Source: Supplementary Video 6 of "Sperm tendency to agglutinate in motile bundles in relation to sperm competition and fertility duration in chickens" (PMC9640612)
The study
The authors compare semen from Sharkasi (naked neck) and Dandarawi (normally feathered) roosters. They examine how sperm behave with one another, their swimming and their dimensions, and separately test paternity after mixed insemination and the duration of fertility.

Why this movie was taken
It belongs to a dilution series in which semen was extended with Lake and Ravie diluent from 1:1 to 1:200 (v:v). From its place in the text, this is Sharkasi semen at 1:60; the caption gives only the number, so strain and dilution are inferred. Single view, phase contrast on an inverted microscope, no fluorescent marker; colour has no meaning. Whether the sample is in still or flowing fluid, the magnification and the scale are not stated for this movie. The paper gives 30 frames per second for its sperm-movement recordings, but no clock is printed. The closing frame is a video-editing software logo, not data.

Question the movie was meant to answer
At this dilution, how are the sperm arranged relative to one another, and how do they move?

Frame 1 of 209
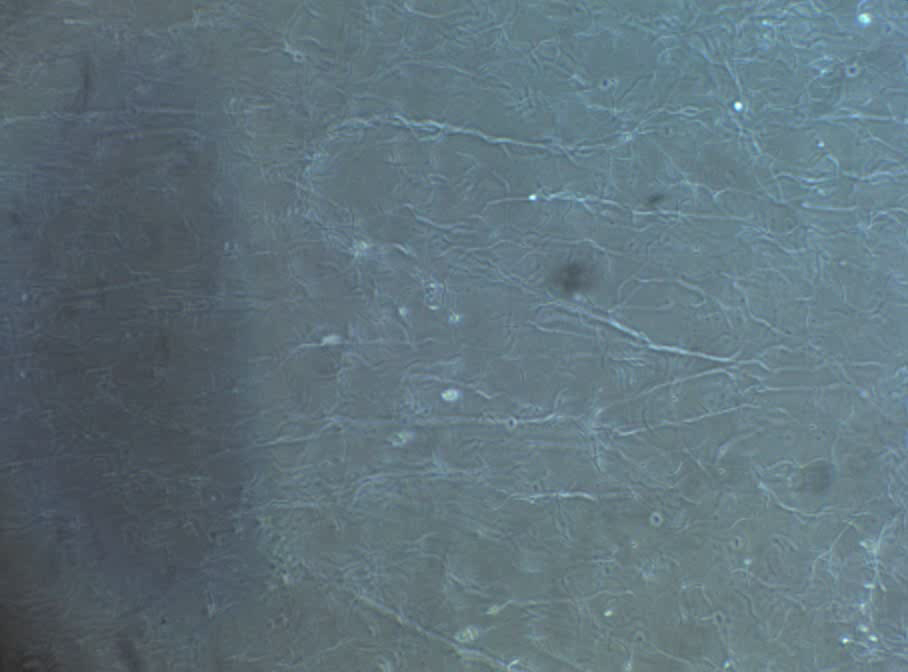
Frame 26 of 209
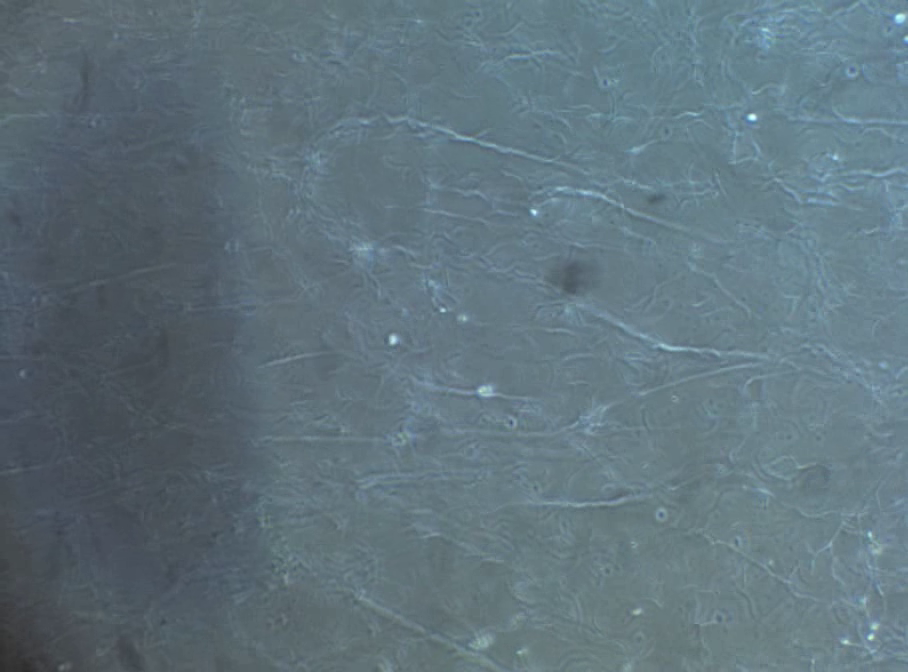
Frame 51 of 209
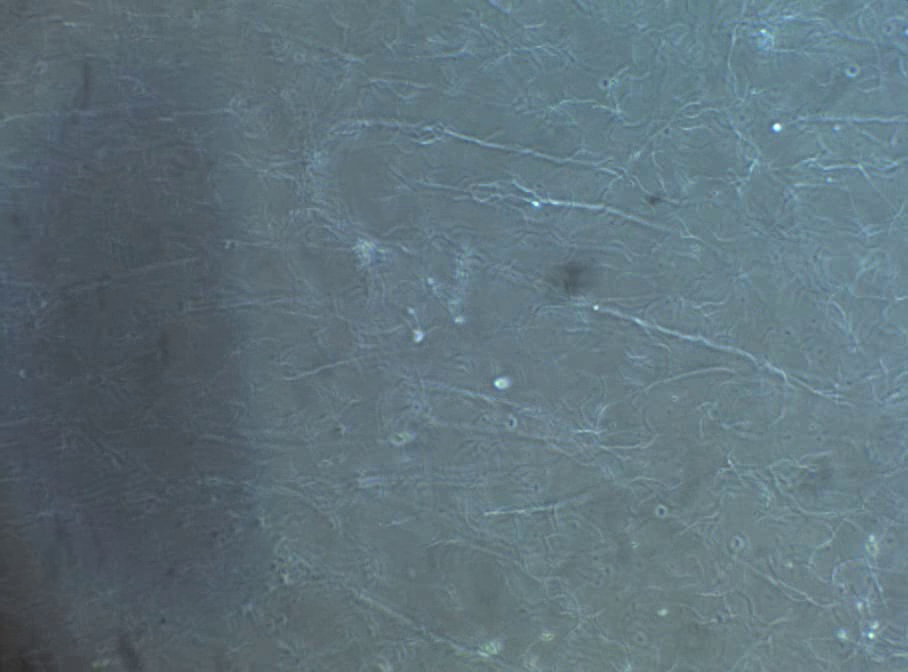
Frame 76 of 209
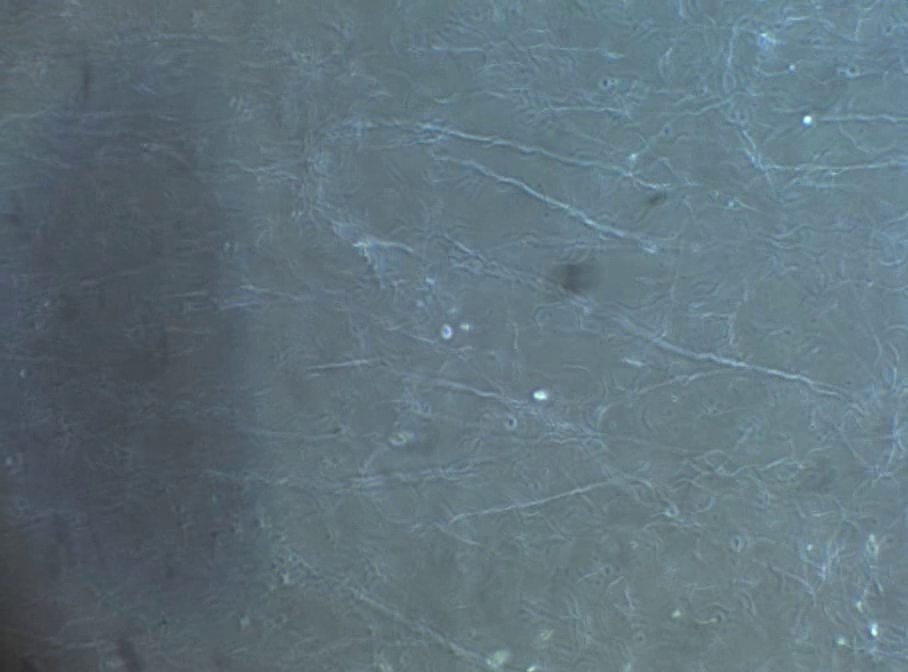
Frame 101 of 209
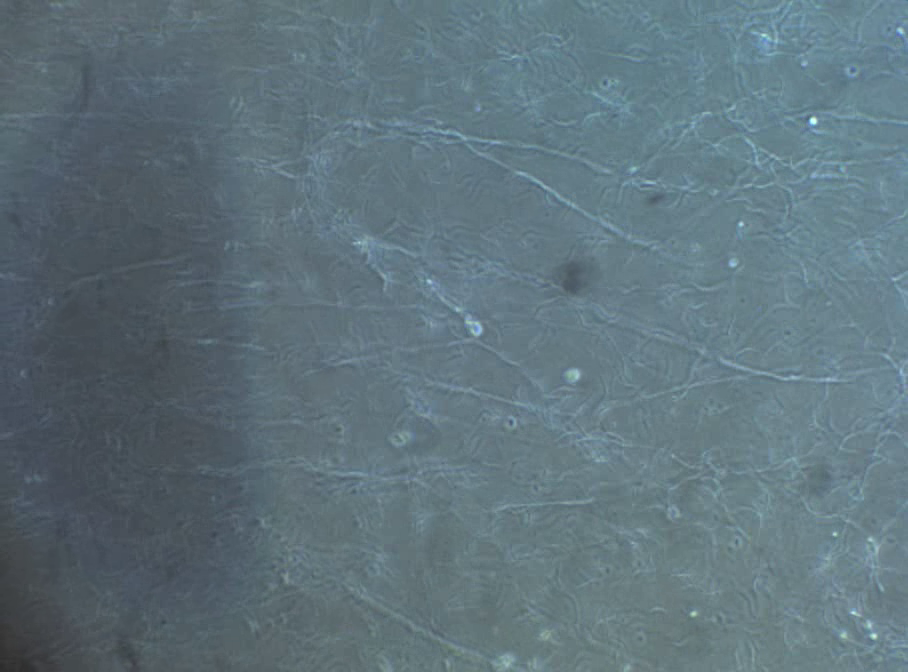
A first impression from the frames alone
Stick-then-release cargo: a body pinned for about 50 frames runs along the bundle as its loop pulls straight. Seen: the body holds its place through about frame 51 while free bodies elsewhere drift. From about frames 56-67 it jumps along the strand, the loop behind it becomes a taut cord, and it later leaves the front end. The long hold followed by abrupt travel looks less like steady carriage than like stored bending or a failed attachment being released. Inference: beating sperm load an anchored point until it lets go, then drag or convey the particle. A local current or a sperm attached to the body could give the same path.

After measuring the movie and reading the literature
Stuck particle breaks free along a sperm thread
In one movie of rooster semen, one small round body stays put on a thread of bundled sperm for about 55 frames, then abruptly runs along the thread several times faster than nearby drifting bodies and leaves its end; it probably came unstuck, but what carried it was not tested.

The cause could not be tested: there are no beads, no immobilised bundles and no height information, and this is one body in one movie. What is seen is clear. A bright round body sits at the left end of a sperm bundle from frame 1 to 55, rocking but with almost no net travel, then starts between frames 56 and 57 and covers about 170 px in 30 frames along the strand. None of four free bodies followed through the run made a comparable step; they moved at 0.2-1.8 px/frame while it ran at about 5-6. Two of those four did have their fastest stretch begin during the run, and the body goes out of focus on the way, so a local or higher-layer current is not excluded; a uniform surge across the field is.

The proposed cause needs correcting. The loop beside the body is highest in frames 10-33 and mostly flat by about 36, twenty frames before release; a small hook at the body lasts to about 48. After a brief dip the body gains speed until about frame 75. A bent filament springing back in water should be fastest at once and then slow, so stored bending is unlikely to drive the run. The taut cord behind the body is not simply the old loop: two strands arrive from the left and meet the body in frames 50-57, just before it goes.

Evidence on what carried it is mixed. Texture 25-60 px behind the body moves fast and rightward in 29% of patches, against 7% ahead of it, with parallel streaks in the ridge kymograph, and speed falls once the strand ends. But across the whole strand zone fast forward motion is no commoner during the run than in frames 1-20, the patches overlap, and the body surges again at frames 107-115 away from any visible bundle. I favour an adhering body that came unstuck when more sperm joined and was then carried with some of them, at about even odds.

It did not repeat in four movies searched with a detector that finds this event, though they hold few suitable bodies.

The source paper describes this movie only as showing individual bundles at 1:60 and says bundles stick to stationary objects. The companion paper, PMC9338266, says they stick to debris, that free heads drag bundles or act like paddles, and that threads catch shorter bundles. A body held on a bundle is thus already described; what is left is one release and ride: a modest new case of a known kind.

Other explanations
1. Release into local or faster-layer fluid flow (about 25%). For: free bodies drift the same way; the body defocuses during the run, so it probably changes height; 2 of 4 free bodies had their fastest window then; it surges again off-bundle. Against: 0 of 4 free bodies made a comparable step; the path follows the strand. No free body is known to be at the same height, so not excluded.
2. A sperm attached to, or pushing, the body (about 18%). For: a thin thread runs to its left side in frames 1-8 and is gone by about 9-12; sperm touch it at 57-61 and 92-95; it fits the off-bundle surge. Against: no persistent flagellum when it is clear of the strand, frames 86-121.
3. Stored elastic bending of the loop (about 5%). Against: the loop had mostly flattened about 20 frames earlier and speed rises until about frame 75; overdamped recoil should be fastest at first. For: a small hook near the body persisted to about frame 48, and speed does dip briefly at 57-62.
4. Tracker jump, drift or splice (under 2%). Against: continuous path; patch correlations 0.82-0.98 apart from one mismatch; fixed marks still; no duplicate frames.

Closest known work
PMC9338266 (passages opened), the same group's Sharkasi bundle paper, is nearest. Same: bundles adhere to stationary particles such as debris; free heads drag the rest of the bundle; free heads along a bundle act like paddles; long threads catch other sperm and shorter bundles. Left as new: one body that comes free and runs along a bundle; release or transport was not found in the passages read.
PMC9640612 (passages opened): source, see above.
PMC5466690 and PMC9591104 (abstract openings only): collective swimming and bundling of bull sperm, no cargo mentioned.
PMC6364505 (abstract opening only): amoebae pick up and move particles by unspecific adhesion; same general idea, different cell.
Search for sperm-driven cargo returned only engineered microrobots.

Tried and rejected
Automatic linker as repeat detector: failed its positive control (the body dims and steps 8 px at frame 57), so its empty results were discarded; replaced by a peak-climbing tracker that finds the event. Of its hits, the Video 5 one was sperm texture and one Video 8 one a large body near the top edge, already moving about. Zone-averaged template flow did not separate the run from other periods; this counts against a bundle-wide conveyor and is reported as such. Body-centred patches overlap and are not independent; no same-place control at other times was run. Seeds E402 and I596 jumped to other objects and were not used. Curvature after about frame 75 is unreliable because the strand ahead has ended.

